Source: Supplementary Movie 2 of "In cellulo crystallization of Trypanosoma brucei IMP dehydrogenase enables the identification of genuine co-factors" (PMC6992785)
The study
The authors infect Sf9 insect cells with a recombinant baculovirus carrying the gene for full-length IMP dehydrogenase (IMPDH) of the parasite Trypanosoma brucei, with an N-terminal His-tag. The protein forms needle-shaped crystals in the cells. They characterise these crystals by light and electron microscopy and use isolated crystals for X-ray free-electron laser crystallography.

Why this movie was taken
It is part of the basic description of the crystals in living cells. Infected Sf9 cells, attached to glass, were filmed by time-lapse differential interference contrast (DIC) microscopy, starting 4 days after infection. It is a single greyscale panel with no fluorescent marker; the long straight needle is an IMPDH crystal, and Sf9 cells are normally about 20-25 µm across. The printed clock (bottom left) runs from 0.0 to 124.5 min over 250 frames, about 0.5 min apart. Scale bar 20 µm (bottom right).

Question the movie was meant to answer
How do a crystal and the cell that contains it behave over about two hours?

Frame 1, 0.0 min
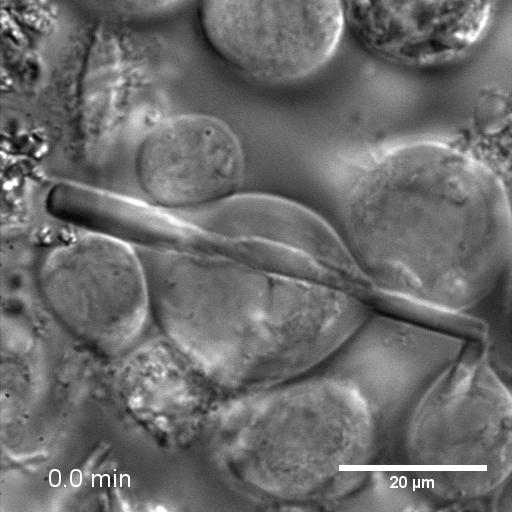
These Sf9 cells have been turned into protein factories by a baculovirus, and one is holding a crystal much longer than itself. In such infections, strong late viral promoters typically drive the foreign gene while the virus replicates in an enlarged nucleus, and cells eventually lyse. Trypanosome IMPDH, normally an enzyme of guanine nucleotide synthesis that assembles into multimers, accumulates here until it packs into a lattice; growth then depends on continued supply of soluble protein. The movie asks whether the needle still grows or moves, and how membrane, cytoskeleton and cytoplasm cope with a rigid rod.

At four days, the central cell's needle is about 60 µm long, two to three times a normal cell diameter. The cell body bulges on both sides of it and tapers along it toward one end, suggesting membrane and cortex stretched by the rod. Both ends project well past the body; whether a thin membrane sleeve covers them cannot be resolved. The cell's smooth, continuous outline and fairly even cytoplasm suggest it is still intact, whereas coarsely granular neighbours and debris are probably dying or lysed cells. A neighbour near one tip also appears to carry a needle, drawing its surface into a point. One frame cannot show whether the crystal is growing.

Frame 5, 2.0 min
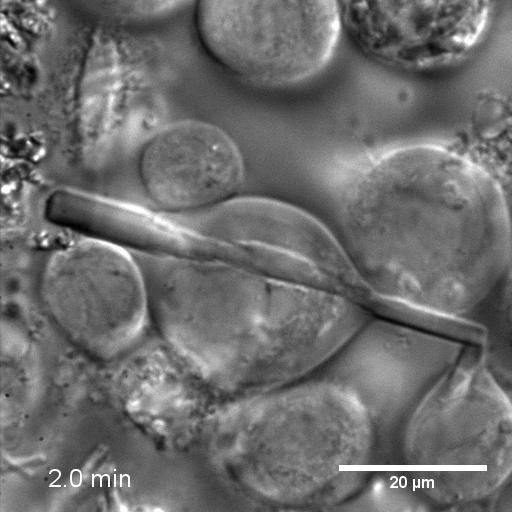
The crystal and the cell stretched around it hold steady over these two minutes. The needle is still about 60 µm long, and both ends still project past the cell body, so neither growth nor dissolution is detectable. The end lying among debris shifts by less than a micrometre, but nearby debris and cells shift similarly. That points to common drift rather than the cell pushing its crystal. Two minutes is too short to exclude slow growth: adding IMPDH to the ends could continue below this resolution.

The cell's outline stays smooth and tapered with no blebbing or collapse, so its membrane and cortex are probably balancing the load from the rod. The bright edge beside the crystal inside the cell looks sharper, which a slight focus change could explain. The small round cell against the needle shows its inner granules changing position and contrast, suggesting a still-fluid cytoplasm; whether this is transport, diffusion or cell rotation cannot be told.

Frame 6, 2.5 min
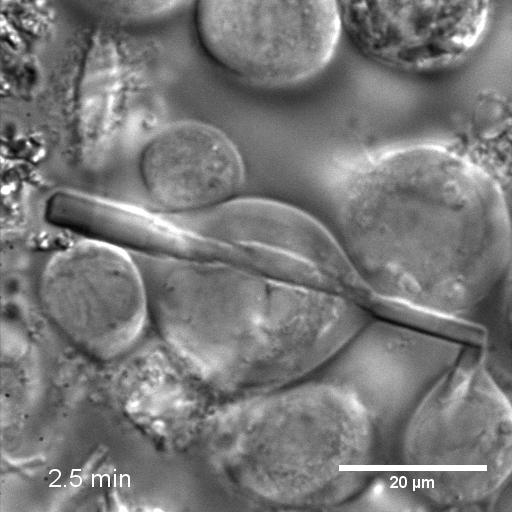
The crystal and its host cell remain mechanically steady over this half minute. Both needle ends keep their position and the cell's tapered outline holds, so there is no sign of growth, sliding or membrane failure. Growth by addition of IMPDH could easily be too slow to register in 30 seconds.

Any activity is inside the cells. In the small round cell beneath the blunt needle end, faint internal streaks and a lower granule become clearer, while a dark granule near its upper edge stays put. That argues against the whole cell rotating and fits small local movements of the contents, although a slight focus change could produce much of it. The round cell above the needle again shows altered granule contrast, consistent with still-mobile cytoplasm. The neighbour at the far tip keeps its drawn-out neck, so that contact is stable so far.

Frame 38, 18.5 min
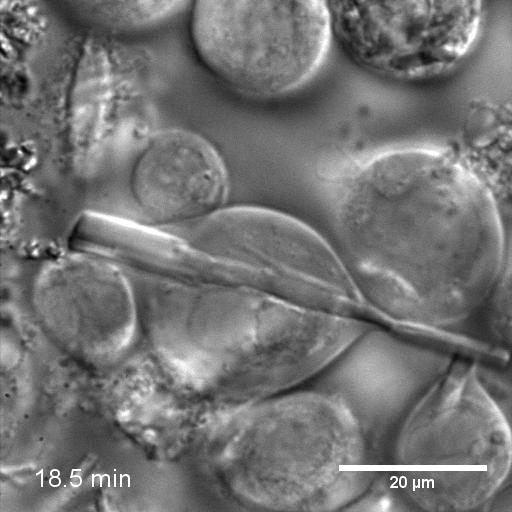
The crystal is now sliding lengthwise through its host cell. Its blunt end draws toward the cell body while its narrow end advances outward past the neighbour's neck. The needle remains about 60 µm long, so this is transport of a rigid rod, not growth at one end and loss at the other. Relative to debris and surrounding cells, it advances roughly 4-5 µm, faster in the last few minutes, so the earlier common-drift explanation no longer suffices.

The host stays smooth and closed around the rod, and the neighbour's neck does not travel with the tip; its contact therefore slips. Uneven membrane or cortical tension on the two sides could probably squeeze the needle along, with or without cytoskeletal motors; cell relaxation or passive pulling by contacts is also possible. Changed facets at the blunt end and a thinner-looking narrow end suggest that the crystal also rolls about its axis, although tilt or focus could contribute.

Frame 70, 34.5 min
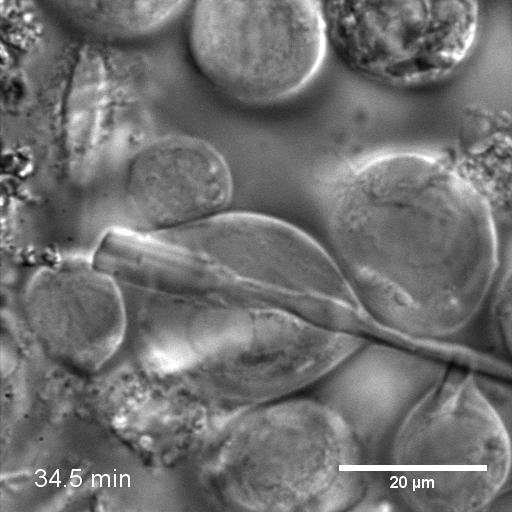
The crystal keeps sliding through its host in the same direction, at a fairly steady pace: about 4 µm relative to debris and neighbouring cells over 16 minutes, roughly a quarter of a micrometre per minute. The far tip has left the field, so total length can no longer be measured. However, the thickness step just beyond the cell's exit moves outward by about as much as the blunt end moves inward, so the rod travels as one piece and the blunt end is not dissolving.

The host's upper bulge stays in place, with its outline closed and the rounded compartment beneath the needle intact. Its membrane and cortex must therefore slide along the rod or remodel around it, probably under unequal tension, although an external pull beyond the field is possible. The neighbour's neck again stays behind, making towing by that contact unlikely. The bright facet at the blunt end narrows, consistent with continued rolling, though focus could contribute.

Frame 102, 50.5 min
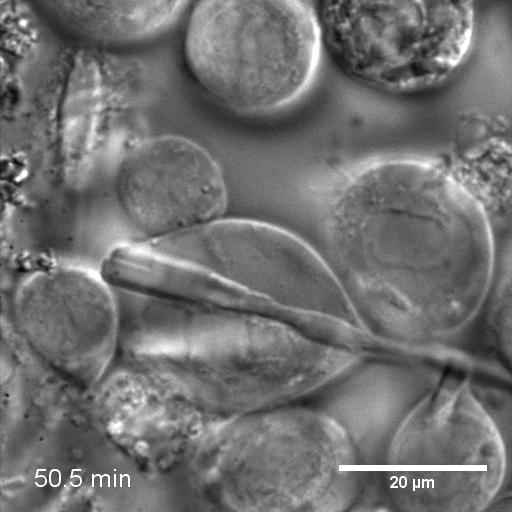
The crystal keeps sliding through its host, but the movement is fading. Its blunt end moves inward by about 2 µm relative to the neighbouring cells, half the previous interval's advance, and most of this happens before about 45 min. A fine internal ledge, the shoulder of the broad segment and the thickness step beyond the host's exit all advance by about the same amount, so the rod still travels as one piece and its end is not dissolving. The part outside the host now lies several degrees flatter than the part inside it and blurs, so the needle is probably bending or tilting where the cell grips it, although refraction by the cell could contribute.

The host remains smooth and closed, and its inner compartment boundaries stay put while the rod slips past. The driving tension has probably relaxed, or friction and contacts now balance it. Longitudinal facet edges appear and shift, supporting further rolling, although focus contributes. The small cell beside the blunt end has begun to change shape rhythmically: its lower end draws to a point around 38, 43.5 and 50.5 min and blunts around 40 and 47 min. Repeated cycles of this kind favour active cortical contraction over a steady pull.

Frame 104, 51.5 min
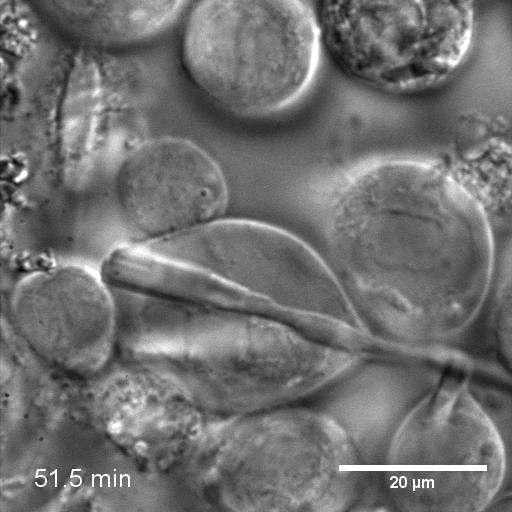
The small cell beside the blunt needle end rounds up again, completing another of its shape cycles within a minute. At 51.0 min its point is already blunting; by 51.5 min it has pulled back about 2 µm into a smooth curve, while the cell body shifts slightly away from the crystal. The lower end blunted in the same way at about 40 and 47 min and was drawn out again each time, so this is probably a recurring contraction rather than the one-off release of an adhesion, although a weak contact that repeatedly lets go could add to it. The cell's upper edge now dips beneath the debris cluster, which stays put and so may be an anchor, or simply an obstacle.

The crystal does not respond. Its blunt end and internal facets stay in place, and the host's outline is unchanged, so this neighbour was not measurably holding or pushing the rod. Sliding is paused over this minute, which fits the slowdown but is too short to show that it has ended.

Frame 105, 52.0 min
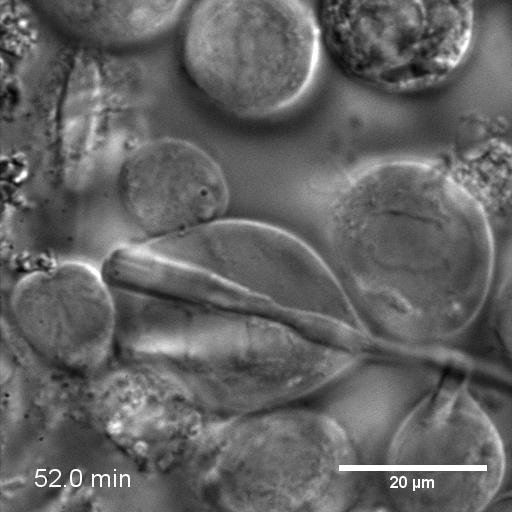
The small cell beside the blunt needle end goes on through its shape cycle, and it now folds around the debris above it. With the lower end still blunt, the dip in its upper edge sharpens within half a minute into a heart-shaped notch as the lobe nearer the crystal bulges up by a fraction of a micrometre, and faint streaks fan from the notch into the cell. The lobe also rose as the lower end shortened, so contents are probably being squeezed upward. An outward-pulling anchor should draw the membrane to a point, so this indentation favours the debris acting as an obstacle, although a pinned spot in an otherwise expanding surface could also make it. The streaks are probably membrane folds, unless focus has merely revealed them.

The crystal stays still, with its blunt end and facets in place and the host's outline closed, so the sliding pause continues. The round cell above shifts about 0.3 µm along the host, and a dark granule sharpens at their contact, consistent with slight rolling or refocusing.

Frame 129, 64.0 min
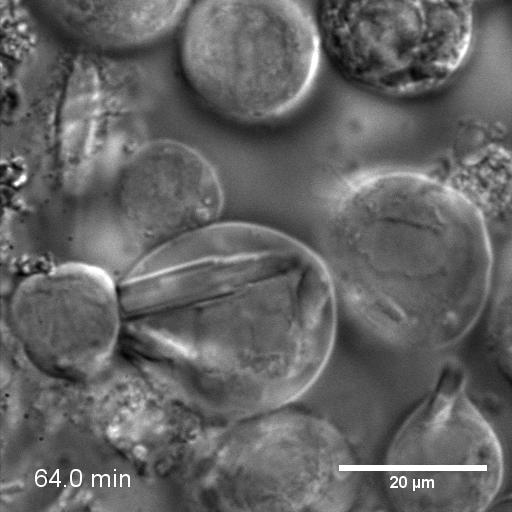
The crystal has apparently broken, and the host has sprung back into a round cell. The change falls within one half-minute, between 55.5 and 56.0 min: the projecting length disappears from view, while the part inside becomes a long segment of about 25 µm and a short one set at a sharp angle. The break lies at the needle's waist inside the cell, not where the rod left it. By 58 min the cell's taper has pulled in about 5 µm and its cortex has carried the short piece around the inside of its rim; the long piece has swung about 23° and its blunt end presses on the small neighbour, then it creeps roughly 6° further by 64 min. Dark streaks gather from about 58.5 min where host and neighbour meet beneath the blunt end, probably folds in newly slack surface.

Stored membrane and cortical tension probably drove the rounding, and the misaligned outer part beforehand suggests the rod was under a bending load; whether tension broke the needle or a break released it is still not visible. The outline stays closed, so there is no sign of lysis. The outer part may have snapped off and left focus, or been partly a retracting membrane-covered extension. The other neighbour's neck stands unsupported, consistent with its own internal crystal.

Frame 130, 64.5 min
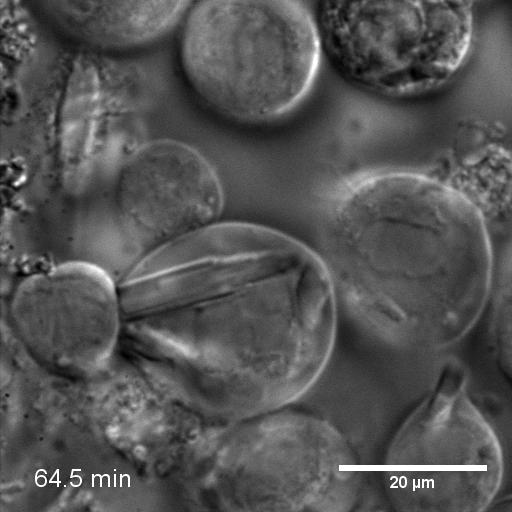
The broken crystal and its host have settled into a mechanical balance. Both crystal pieces keep their position and angle, and the host's rounded outline stays closed, so the fast recoil is over and nothing suggests further fracture, dissolution or lysis. Cortical tension is probably now balanced by the stiffness of the long piece, which spans much of the cell, and by the small neighbour at its blunt end.

That neighbour stays flattened against the crystal-bearing end without visibly yielding. Inside it, a granule near the lower edge becomes more distinct and the faint streaks shift in contrast, while the notch beneath the debris persists. In the round cell above, small granules near the host contact shift by about half a micrometre. These changes fit a still-fluid cytoplasm, but the whole field also dims by about a sixth, and slight refocusing or cell rotation could explain them equally well. Half a minute is too short to show whether the balance will last.

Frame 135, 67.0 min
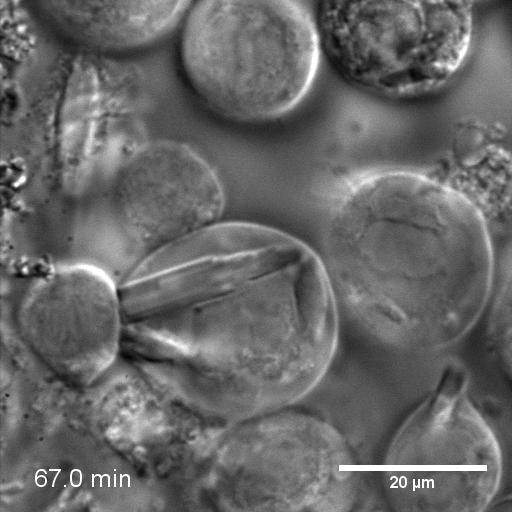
The balance between the crystal fragments and their host is slipping: the short fragment turns against the cell rim. Most of this happens between 66.0 and 66.5 min, when it goes from a bright-and-dark wedge to a longer, broad blade lying along the cortex. The long fragment barely moves, which suggests a hinge-like contact at its tip rather than new crystal growth. The rim bulges only about 0.3 µm there and stays closed, so the cortex is probably still pressing the fragment into line with its curve, although refocusing may exaggerate the blade. Granules in the host's lower cytoplasm rearrange at the same time, so that region is still fluid. My earlier "settled" was premature.

The small neighbour shortens more gradually. Its far side withdraws about 1 µm toward the host, the notch beneath the debris disappears, and its lower edge is drawn to a blunt point, probably by adhesion there. The debris barely moves, supporting its role as an obstacle the cell has slipped past.

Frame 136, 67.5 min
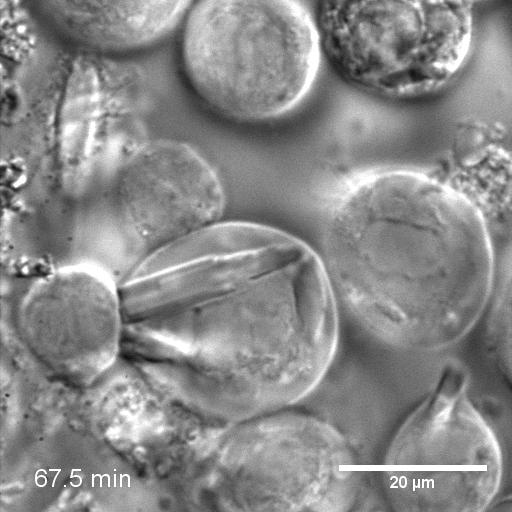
The host and its crystal fragments have paused again after the short fragment's turn. The short fragment stays along the cortex as a blade of similar length, still meeting the long fragment's tip at nearly the same angle, and the rim beside it neither bulges further nor opens. The reorientation therefore came as a brief slip, probably as cortical tension overcame friction at that contact, rather than a continuous rotation. Nothing indicates crystal growth or dissolution. Granules in the host's lower cytoplasm still change their pattern, consistent with fluid contents, but the whole field brightens by about a third at the same moment, so illumination or exposure may account for some of the change in contrast.

The small neighbour goes on rounding slightly: its far side draws in by a few tenths of a micrometre, and its edge beneath the debris becomes more evenly curved. Its lower edge remains bluntly pointed and its face against the crystal-bearing end stays flattened, so cortical tension is probably still working against those two contacts.

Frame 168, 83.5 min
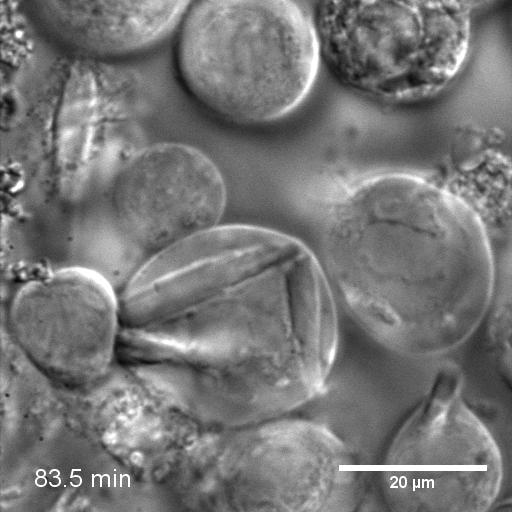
The host is losing its round shape because the crystal pieces inside are now bracing it from within. The fragment along the rim keeps turning into the focal plane: its visible length rises from about 11 to 18 µm, mostly by about 75 min. Its far end then pushes outward; a faint glow appears just beyond the rim there by about 79.5 min, and by 83.5 min the cortex is drawn into a sharp corner while the nearby rim straightens. The outline still looks closed, so the membrane appears to bear this point load without lysis. Growth at that speed is unlikely; the fragment was probably foreshortened, so calling it "short" was misleading, and it may include much of the lost outer needle, drawn inside rather than shed. The long piece keeps its length but turns another 4-5° by about 74.5 min, so both pieces swing together, and its changing facets suggest that it also rolls.

The small neighbour re-extends about 1 µm away from the host, mostly early on, and its notch returns beneath the stationary debris, so it had not slipped past that obstacle for good. Pressure from the crystal-bearing end may contribute.

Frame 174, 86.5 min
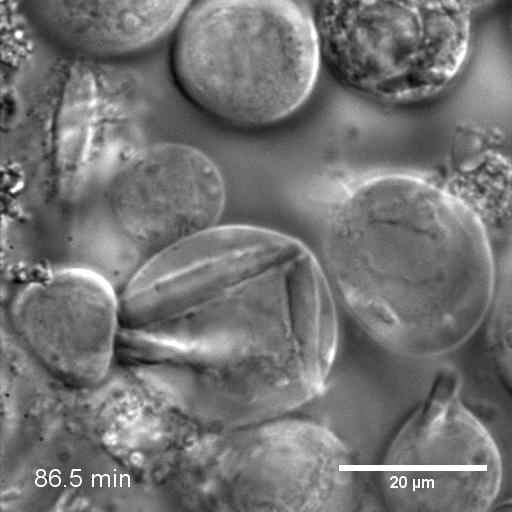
The host and its crystal pieces have reached another standstill. Both fragments keep their length, angle and meeting point, and the cortex stays drawn into a sharp corner over the rim fragment's far end without visibly opening. The membrane and cortex can therefore hold this point load for at least three minutes, probably because cortical tension and the fragments' stiffness balance again. No growth or dissolution is detectable.

The round cell resting on the host is more active. Between half-minute frames, a dark granule sharpens near its lower edge and then fades, and bright granules appear beneath its far rim, while its outline and the host's crystal edges stay equally sharp. That weakens the refocusing explanation and favours granules moving in depth through a fluid cytoplasm. Diffusion could suffice, so this does not prove active transport.

A separate round cell farther away bulges gradually by almost 1 µm on one side, perhaps by slight spreading or rolling, with no contact from the crystal. The small neighbour keeps its notch and flattened contact.

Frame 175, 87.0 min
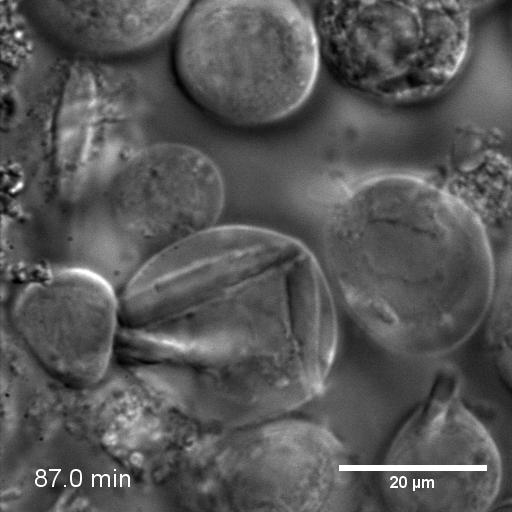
The braced host stays at its standstill. Both crystal pieces keep their length, angle and meeting point, and the cortex remains drawn to a closed corner over the rim fragment's far end, so the membrane has now carried this point load for about three and a half minutes. No growth, dissolution or leakage is detectable, though half a minute could not reveal slow addition of IMPDH.

The round cell resting on the host again shows the clearest activity. A dark granule becomes distinct in its upper interior, and the bright granules beneath its far rim change their pattern, while its outline and its contact with the host stay put. The whole field dims by about a quarter, but uniform dimming would not rearrange granules. This fits continued movement in a fluid cytoplasm, probably including movement in depth; diffusion is enough to explain it, and slight focus change or rolling is not fully excluded. The small neighbour keeps its notch and flattened contact.

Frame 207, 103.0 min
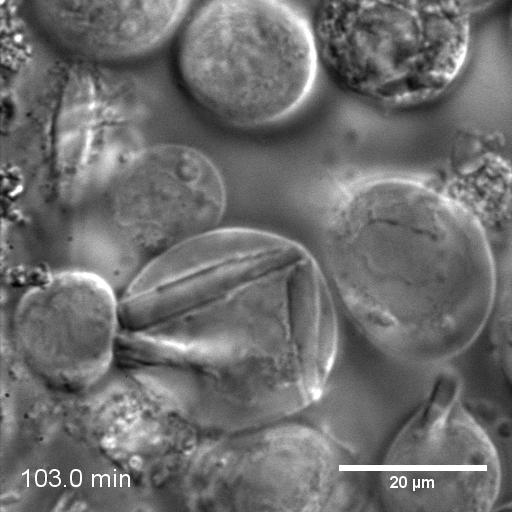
The braced host carries its crystal pieces through another 16 minutes, so the standstill has become a lasting mechanical balance. Relative to nearby debris, both pieces stay within about 0.3 µm, keep their meeting point and neither lengthen nor widen measurably, and the cortex stays drawn into a closed corner without visible lysis. The bright point at that corner strengthens gradually from about 88 min, and the long piece's facets look crisper. Slight rolling or refocusing could cause both, and neither shows growth.

The small neighbour keeps up its rhythm: its lower end draws toward a point about every five minutes, around 91.5, 97 and 101.5 min, then blunts by 103 min as the far side pulls in by about half a micrometre. Its cortex is probably contracting repeatedly against fixed contacts. The large smooth compartment above a brighter rim of cytoplasm is probably the virus-enlarged nucleus.

In the round cell resting on the host, small vesicles lie beneath the far rim by 95 min, and a vacuole-like body about 3 µm wide is present from about 96 min and most distinct at 103 min. Fusion, swelling or movement into focus could explain it; vacuolation could signal late infection stress.

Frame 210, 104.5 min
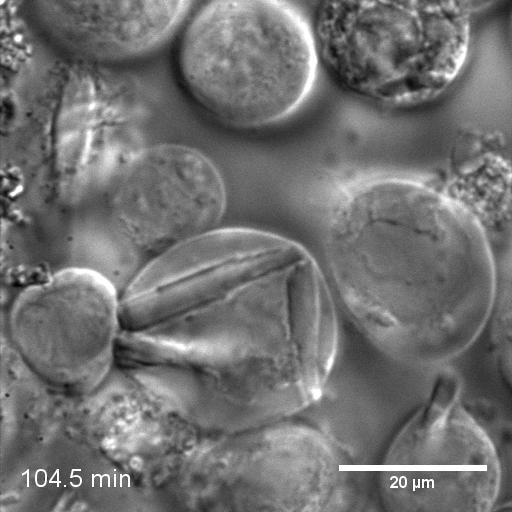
The small neighbour pushes its far side back out, reversing its recent contraction. Most of the roughly 0.7 µm extension occurs by 104.0 min, after which it slows. Its upper lobe rises about half a micrometre beside the stationary debris, deepening the notch, while its lower contact stays put. This repeated shape change probably reflects a shifting balance between cortical tension and internal pressure around fixed contacts. The crystal-bearing end does not move, weakening my earlier idea that pressure from it drives these extensions. Inside, the large smooth compartment, probably the nucleus, lies closer to the far lower cortex, and cytoplasm thickens on the side facing the host, so contents are redistributed or the cell has tilted slightly.

The host still holds both crystal pieces and its closed corner without change. In the round cell resting on it, the vacuole-like body stays beneath the far rim and merely loses contrast by 104.5 min while the outline stays sharp. It has now been present for over eight minutes, so it is probably a real vesicle or vacuole drifting slightly out of focus rather than a passing optical effect.

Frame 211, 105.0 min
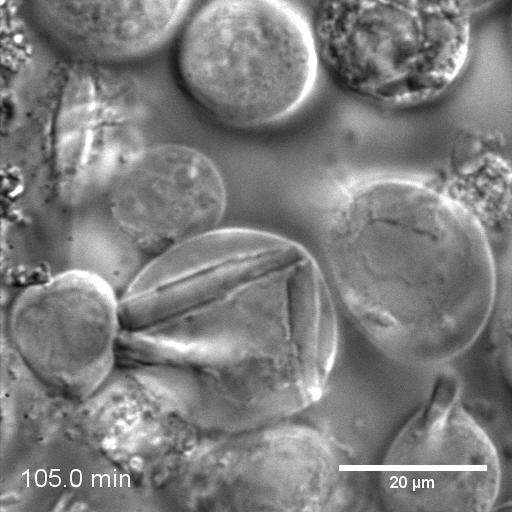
The small neighbour now lengthens toward its lower contact as its upper lobe subsides. The lower end draws from a blunt base into a clearer point, extending by roughly half a micrometre or more, while the lobe beside the stationary debris drops about a third of a micrometre and the notch becomes shallower. Its far side holds its position, so the outward push has stopped. This suggests that the cell is redistributing its contents between fixed contacts rather than swelling as a whole; cortical tension and adhesion at the lower end probably guide it, although a slight tilt could contribute.

The host still holds both crystal pieces and its closed corner in place, so the crystal is not driving this change. In the round cell resting on it, a vacuole-like body with a bright spot is distinct again beneath the far rim. If it is the same body, its return supports movement through focus rather than loss.

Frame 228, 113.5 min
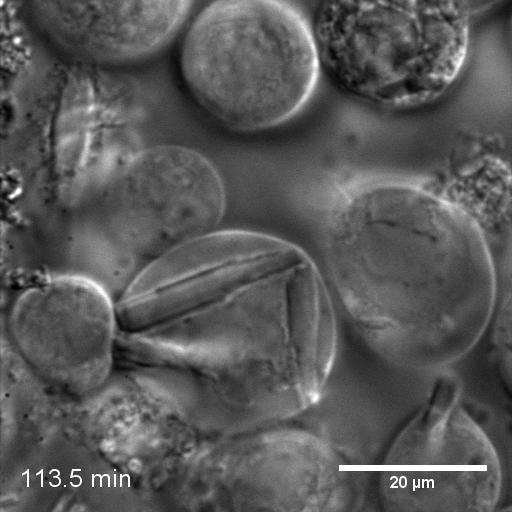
The small neighbour keeps contracting and relaxing in repeated cycles. Its lower end sharpens to a point by 106.5 min, blunts by 108-109 min, sharpens again by 112 min and has blunted once more at 113.5 min: a swing of roughly 1-2 µm, about every 5-6 minutes. The upper lobe partly alternates, subsiding as the point lengthens and rising between points, so the cell appears to shuttle contents between its ends. This is close to the rhythm that began about 35 min into the movie, and a return to the same shape argues for active cortical contraction. Rounded cells of other types, such as mouse blastomeres, show periodic cortical waves of contraction (PMC8982894); here an actomyosin cause is probable but untested, and rocking on its contacts could contribute.

The host crystal does not follow this rhythm: both pieces and the closed corner hold, with no detectable growth or lysis. The round cell resting on the host loses its vesicle detail and lower outline, probably through focus or depth, since other cells soften too.

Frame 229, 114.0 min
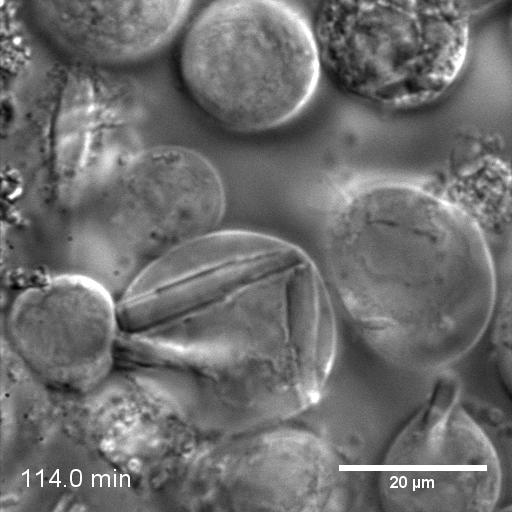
The small neighbour begins another outward swing after blunting its lower end. Its far side moves away from the host by about 0.4-0.5 µm in half a minute, while the debris in its notch and its contact with the crystal-bearing end stay put. The lower end stays blunt. This fits contents pushed sideways as the point shortens, probably by cortical contraction, but one step cannot confirm the rhythm. The large smooth compartment, probably the nucleus, stands out more clearly beneath a thicker bright rim at the upper lobe. Cytoplasm may have gathered there, although the whole field also brightens by about a quarter, and slight refocusing or tilt would look similar.

The host stays braced: both crystal pieces and the closed corner hold, with no detectable growth, dissolution or lysis. In the round cell resting on it, a cluster of granules reappears beneath the far rim and dark granules sharpen near its lower edge. Their return supports the earlier reading that detail was lost through focus or depth, not through breakdown of the contents.

